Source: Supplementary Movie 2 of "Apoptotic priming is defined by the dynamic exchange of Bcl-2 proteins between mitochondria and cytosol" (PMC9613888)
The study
The authors use live imaging to measure how anti-apoptotic Bcl-2 family proteins (Bcl-XL, Bcl-2, Bcl-W) are distributed and move between mitochondria and cytosol, and how this relates to a cell's readiness for apoptosis.

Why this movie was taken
It belongs to a set of three, one per protein, listed in the supplement as paGFP-Bcl-2. The cells are mouse embryonic fibroblasts lacking Bax and Bak, transiently expressing Bcl-2 tagged with photoactivatable GFP (green, becomes fluorescent where activated). Red is H2B-mRFP, a nuclear marker of transfected cells. No BH3-only protein is listed as co-expressed. A region outside the nucleus is activated with a 405 nm laser for 10 ms and its green signal is then followed. Spinning-disc confocal, 63× objective, single panel, 30 frames. Related experiments were imaged every 5 s; the interval is not stated for this file. No clock or scale bar is printed.

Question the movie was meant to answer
After local photoactivation, what happens to the green Bcl-2 signal in the activated region and in the rest of the cell over time?

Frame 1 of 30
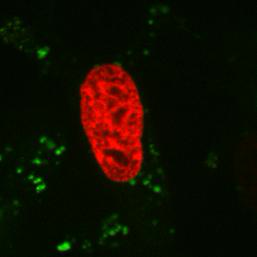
The cell is a fibroblast without Bax and Bak, so Bcl-2 sits in it without its main pore-forming partners, and the mitochondrial outer membrane cannot be opened by the usual Bax/Bak route. Bcl-2 normally restrains those proteins and binds BH3-only proteins. Its hydrophobic C-terminal tail anchors it in membranes, in other work mainly the mitochondrial outer membrane and the ER. Photoactivation lights up one subset of paGFP-Bcl-2, turning a question about location into one about movement. Anchored protein should stay on the activated organelles, spreading only within continuous membrane or as organelles move and fuse. Protein that leaves the membrane should diffuse through the cytosol within seconds, and could then land on distant mitochondria; in other work Bcl-XL shuttles between mitochondria and cytosol in this way even though part of it is membrane-integral (PMC5020405).

At present the cell is in interphase and looks healthy: H2B-mRFP fills a smooth oval nucleus with textured, uncondensed chromatin and darker gaps that are probably nucleoli. The GFP channel holds only small, scattered clusters, with almost no diffuse signal and no single bright patch or mitochondrial network. Only the puncta hugging the lower nuclear pole lie clearly close to the nucleus; the more distant clusters could belong to neighbouring cells that carry no H2B-mRFP. The activated pool is therefore not evident yet, and this is probably the pre-activation baseline. The puncta could be autofluorescent lysosomes or some already fluorescent paGFP-Bcl-2; one frame cannot separate these.

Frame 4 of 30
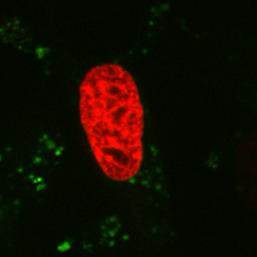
The cell still shows no activated pool of paGFP-Bcl-2: no new bright patch appears, and the cytosol and nucleus gain no diffuse GFP signal, so these frames say nothing yet about whether Bcl-2 stays on membranes or leaves them. They do give a useful baseline of how the bright organelles behave on their own. The puncta keep their neighbourhoods and shift only slightly, while the group beyond the lower nuclear pole loosens into a more open, ring-like cluster. Small vesicles jostling or making short runs on microtubules would do this, and it fits lysosome-like bodies better than a connected mitochondrial network, though their identity is still a guess.

The larger groups of puncta all grow dimmer, most strongly beside the lower nuclear pole but also by about a third in the still cluster to the left, and their surroundings do not brighten. A loss shared by separate groups points to bleaching by the imaging light, with drift out of focus probably adding to it near the pole, rather than to release of protein. The H2B-mRFP-labelled chromatin is unchanged, with no condensation.

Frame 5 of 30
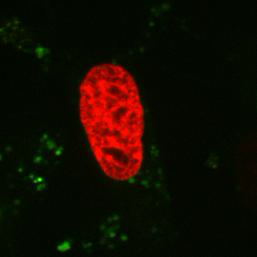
The cell remains at baseline: no photoactivated pool of paGFP-Bcl-2 has appeared, and neither cytosol nor nucleus gains diffuse GFP signal, so the retention-or-release question is still open.

The bright bodies move differently from one part of the cell to another. The cluster to the left of the nucleus keeps almost exactly the same arrangement, while the ring-like group beyond the lower pole rearranges and the small puncta flanking that pole shift slightly and dim. Because neighbours hold still, stage drift cannot explain this. The mobile bodies are probably separate vesicles being nudged or carried along the cytoskeleton, some of them slipping out of the thin confocal plane, while the still ones may be tethered or crowded. None of them spreads into a network or haze, as signal passing into connected membrane or cytosol would. The H2B-mRFP chromatin pattern and smooth nuclear outline persist, with no sign of apoptotic condensation.

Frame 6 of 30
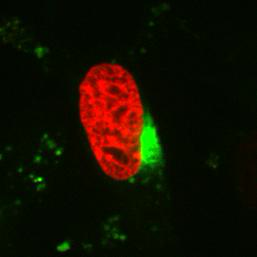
The 405 nm pulse has now switched on a local pool of paGFP-Bcl-2, which lights up in the cytoplasm against the lower flank of the nucleus. This region was almost dark one frame earlier, so the cell held plenty of Bcl-2 that could not be seen, confirming that the earlier frames were baseline. The old puncta elsewhere barely change, as expected for bodies outside the activated region.

Most of the activated Bcl-2 is still where it was lit. Freely soluble protein would normally disperse across a cell within seconds, yet the distant cytoplasm barely brightens. The half of the nucleus beside the patch takes on a faint glow in the same frame; because it appears at once and fades away from the patch, it is probably out-of-focus light from activated protein rather than Bcl-2 entering the nucleus. The mottled lower part of the patch, with darker gaps, suggests crowded membranes, probably mitochondria and perhaps ER, though the brightest part is too saturated to resolve. The fainter fringes above and below could be early spread through continuous membrane, a small mobile fraction, or stray activating light. One post-activation frame cannot establish retention; the coming decay will.

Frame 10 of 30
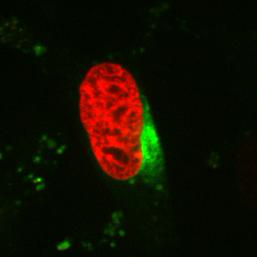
The activated paGFP-Bcl-2 is now spreading out of the region where it was lit, but gradually and mostly into neighbouring cytoplasm. Over four frames the saturated core dims and breaks into a mottled pattern with darker gaps, while the fringes strengthen: a tapering strip climbs along the nuclear flank and a broader haze fills toward the lower pole. The summed signal across the cell stays nearly constant while the share inside the activated area falls from about three quarters to two thirds of the cytoplasmic total, so redistribution rather than bleaching explains most of the change, although saturation makes the first value a minimum.

The spread is graded, strongest near the source and only just detectable on the far side of the nucleus. A thin edge of signal also creeps around the lower nuclear pole, hugging the nucleus. Lateral diffusion of tail-anchored Bcl-2 through continuous membrane, probably ER and the nuclear envelope joined to it, would do this. Slow release and rebinding nearby could look similar, and the unstated interval prevents a rate. The straight outer boundary is probably the cell edge. H2B-mRFP chromatin remains uncondensed.

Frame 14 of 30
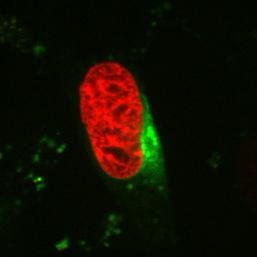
The activated paGFP-Bcl-2 now seems to be separating into a pool that stays and a pool that moves. As the saturated core dims, it resolves into bright clumps around a darker centre, still exactly where the pulse landed, while the cytoplasm nearest to it stops gaining signal and the zones further past the lower pole keep brightening. That order, near places filling first and distant ones later, is what slow diffusion from a source gives. The clumps are probably mitochondria: discrete organelles that hold tail-anchored Bcl-2 and can share it only by fusing or releasing it.

The smooth pool is probably Bcl-2 diffusing through the continuous ER. A faint haze now borders the lower and far sides of the nucleus and is strongest right at the border of the lower pole, which would fit, since ER and nuclear envelope are one membrane. Slow release into cytosol remains possible, and the lack of any further rise inside the nucleus does not exclude it, because a fusion of roughly 50 kDa would cross nuclear pores slowly. The old puncta away from this cell's nucleus go on fading instead of gaining label; they probably lie in neighbouring cells, so they do not report on where the mobile protein can bind.

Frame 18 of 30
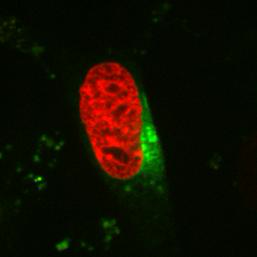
The activated paGFP-Bcl-2 is still leaving its source, and its mobile part is still reaching further into the cell. The organelles that kept it are rearranging within the activated area without losing their label. The clumps that ringed a darker centre close in around it, and by now they form a compact bright group toward the cell edge and smaller spots beside the nucleus and below. Clumps that shift yet stay distinct suggest Bcl-2 riding on moving organelles, probably mitochondria being nudged, bending or perhaps fusing. Slight focus drift could add to this, and fusion itself is not resolved.

The clumps dim only modestly, and the spaces between them fade faster. Close to the source the smooth signal no longer rises, but the lower cell body and the haze on the far side of the nucleus keep brightening, faintly and steadily. That fits a mobile fraction that has filled the nearby membrane, probably ER, and is now draining outward through it, beside a retained fraction exchanging slowly. Total signal falls by only a few percent in this interval, so bleaching contributes little. The chromatin stays uncondensed.

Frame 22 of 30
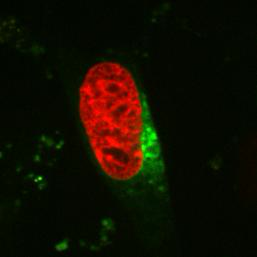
The organelles that kept activated paGFP-Bcl-2 are still changing shape while holding their label. The compact group near the cell edge opens into curved, strand-like segments, and a thin labelled loop forms around a darker centre at the lower end of the activated area, then persists. Label confined to curved outlines supports Bcl-2 held in membranes rather than in local cytosol. The strands are probably mitochondria bending or coming into focus. The loop could be a curled mitochondrion or membrane wrapped around an unlabelled vesicle, and without a mitochondrial marker these cannot be separated.

The smooth pool remains along the nuclear flank and below the lower pole, and faint signal around the far side of the nucleus is slightly easier to see. This suggests the mobile fraction is still creeping outward, probably through ER, although slow cytosolic exchange is not excluded. The retained structures remain much brighter than their surroundings, so mixing is far from complete. The chromatin stays uncondensed.

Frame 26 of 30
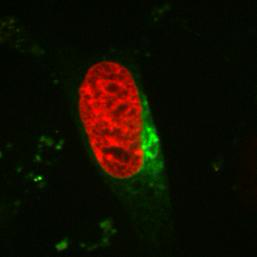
The membranes that kept activated paGFP-Bcl-2 are remodelling again while holding their label. The curved segments near the cell edge link into a more continuous, bent strand, and the loop at their lower end sharpens around a dark interior, its outer side now clearly drawn. Linked, bending strands favour tubular mitochondria over isolated vesicles, although a small focus shift could also sharpen them and fusion is not resolved.

The mobile pool goes on moving outward. Smooth signal near the source, along the nuclear flank, no longer rises, but the haze around the far side of the nucleus and in the most distant parts of the cell body keeps brightening. No separate distant organelles stand out in it, so the protein arrives as a smooth wash, as it would in ER seen at this resolution. Dark round gaps in the haze are probably unlabelled vesicles. Membrane diffusion and slow cytosolic exchange both remain possible.

The haze now outlines a spindle-shaped cell, and most of the old puncta lie outside it. They are probably autofluorescent bodies in neighbouring cells.

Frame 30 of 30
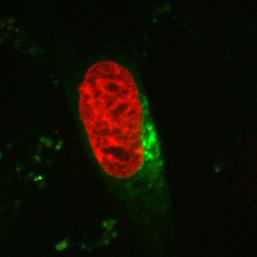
The activated paGFP-Bcl-2 ends the movie still concentrated on membranes where it was lit, even as those membranes keep rearranging. The linked segments near the cell edge persist as a bent strand with bright spots along it, and the loop below keeps its outer side until the last frame, where it turns faint and broken. A strand that bends over several frames without falling apart favours tubular mitochondria, though focus shifts still limit this and fusion is not resolved.

The mobile pool is still spreading. The haze on the far side of the nucleus and at the upper end of the cell continues to brighten, and the activated area now holds only about half of the label in the cytoplasm of this focal plane. Yet no distant mitochondria-like structures become visibly labelled, as extensive release and rebinding should produce. In the companion movies, where the interval is also unstated, Bcl-XL and Bcl-W do label thread- and grain-like organelles across the cell within a few frames of activation, so this pattern would have been visible here. The simplest reading is a retained fraction, probably mitochondrial, plus a mobile fraction of similar size that creeps outward, probably through ER. A cytosolic share cannot be excluded without membrane markers. The chromatin stays uncondensed, so the exchange occurs without visible nuclear apoptosis.

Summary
Bcl-2 is held in intracellular membranes by a hydrophobic tail, so its movement reflects both how firmly it is anchored and how those membranes connect. In this fibroblast, which lacks Bax and Bak, only scattered, slowly bleaching puncta were visible through frame 5. Most lay outside the later-revealed cell outline and were probably autofluorescent bodies in neighbouring cells. By frame 6 the pulse had lit paGFP-Bcl-2 beside the nucleus. The frame interval is not stated, so times are frame numbers.

Through frame 10, label spread into adjacent cytoplasm as the bright core dimmed. By frame 14 the cell held two apparent pools: bright clumps, probably mitochondria, and a smoother signal, probably in ER, along the nuclear flank and past the lower pole. From frames 14 to 30 cytoplasm near the source stopped gaining label while ever more distant parts, including the far side of the nucleus, kept brightening. The clumps bent and regrouped with only modest loss of label. Chromatin stayed uncondensed, so nothing suggests apoptosis during the recording.

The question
Activated Bcl-2 leaves its source slowly and incompletely. The activated area, about a tenth of the visible cytoplasm, holds at least three quarters of the cytoplasmic label at frame 6, about 60% at frame 14 and about half at frame 30, in one focal plane. The rest spreads as a smooth, graded haze that reaches near places first and is still growing in distant ones at the end. Summed signal falls by only about a tenth, so most dimming of the core is redistribution rather than bleaching.

No distant mitochondria-like structures become clearly labelled, which argues against rapid release and rebinding throughout the cell. The companion movies show what that looks like: Bcl-XL labels mitochondria-like threads across its cell within a few frames, its activated area ending near a quarter of the label, and Bcl-W spreads almost at once, ending near a tenth. Those are single cells with different activated areas and unstated intervals, so the ranking is suggestive. The movie answers the question partly. Slow, incomplete exchange is clear, but whether the mobile fraction travels in ER or cytosol is not, and saturation at frame 6 and the unknown interval prevent a rate.

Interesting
First, a labelled loop surrounds a dark interior at the lower end of the activated area from about frame 22 to frame 29, then turns faint and broken in frame 30. It could be a curled mitochondrion or membrane around a vesicle. I am confident of the loop, but not its identity. Mitochondrial, ER and lysosomal markers with z-stacks would decide.

Second, within the activated area the bright clumps lose only about an eighth of their signal from frames 14 to 30 while the dimmer spaces lose almost a third, suggesting two pools with different mobility, perhaps mitochondria and ER. Confidence is moderate, because focus and organelle movement contribute. Testing needs organelle markers and Bcl-2 targeted solely to ER or mitochondria.

Third, the spreading label brightens along the border of the lower nuclear pole, where it ends clearly stronger than in the cytoplasm just outside. The nuclear interior only glows beside the patch from frame 6, probably from out-of-focus light, and gains little after that. This favours membrane-bound movement, perhaps through ER continuous with the nuclear envelope, but confidence is low because the fusion protein would enter nuclei slowly and crowded perinuclear ER could look the same. Tailless paGFP-Bcl-2 and plasma-membrane permeabilization would separate soluble from anchored protein.

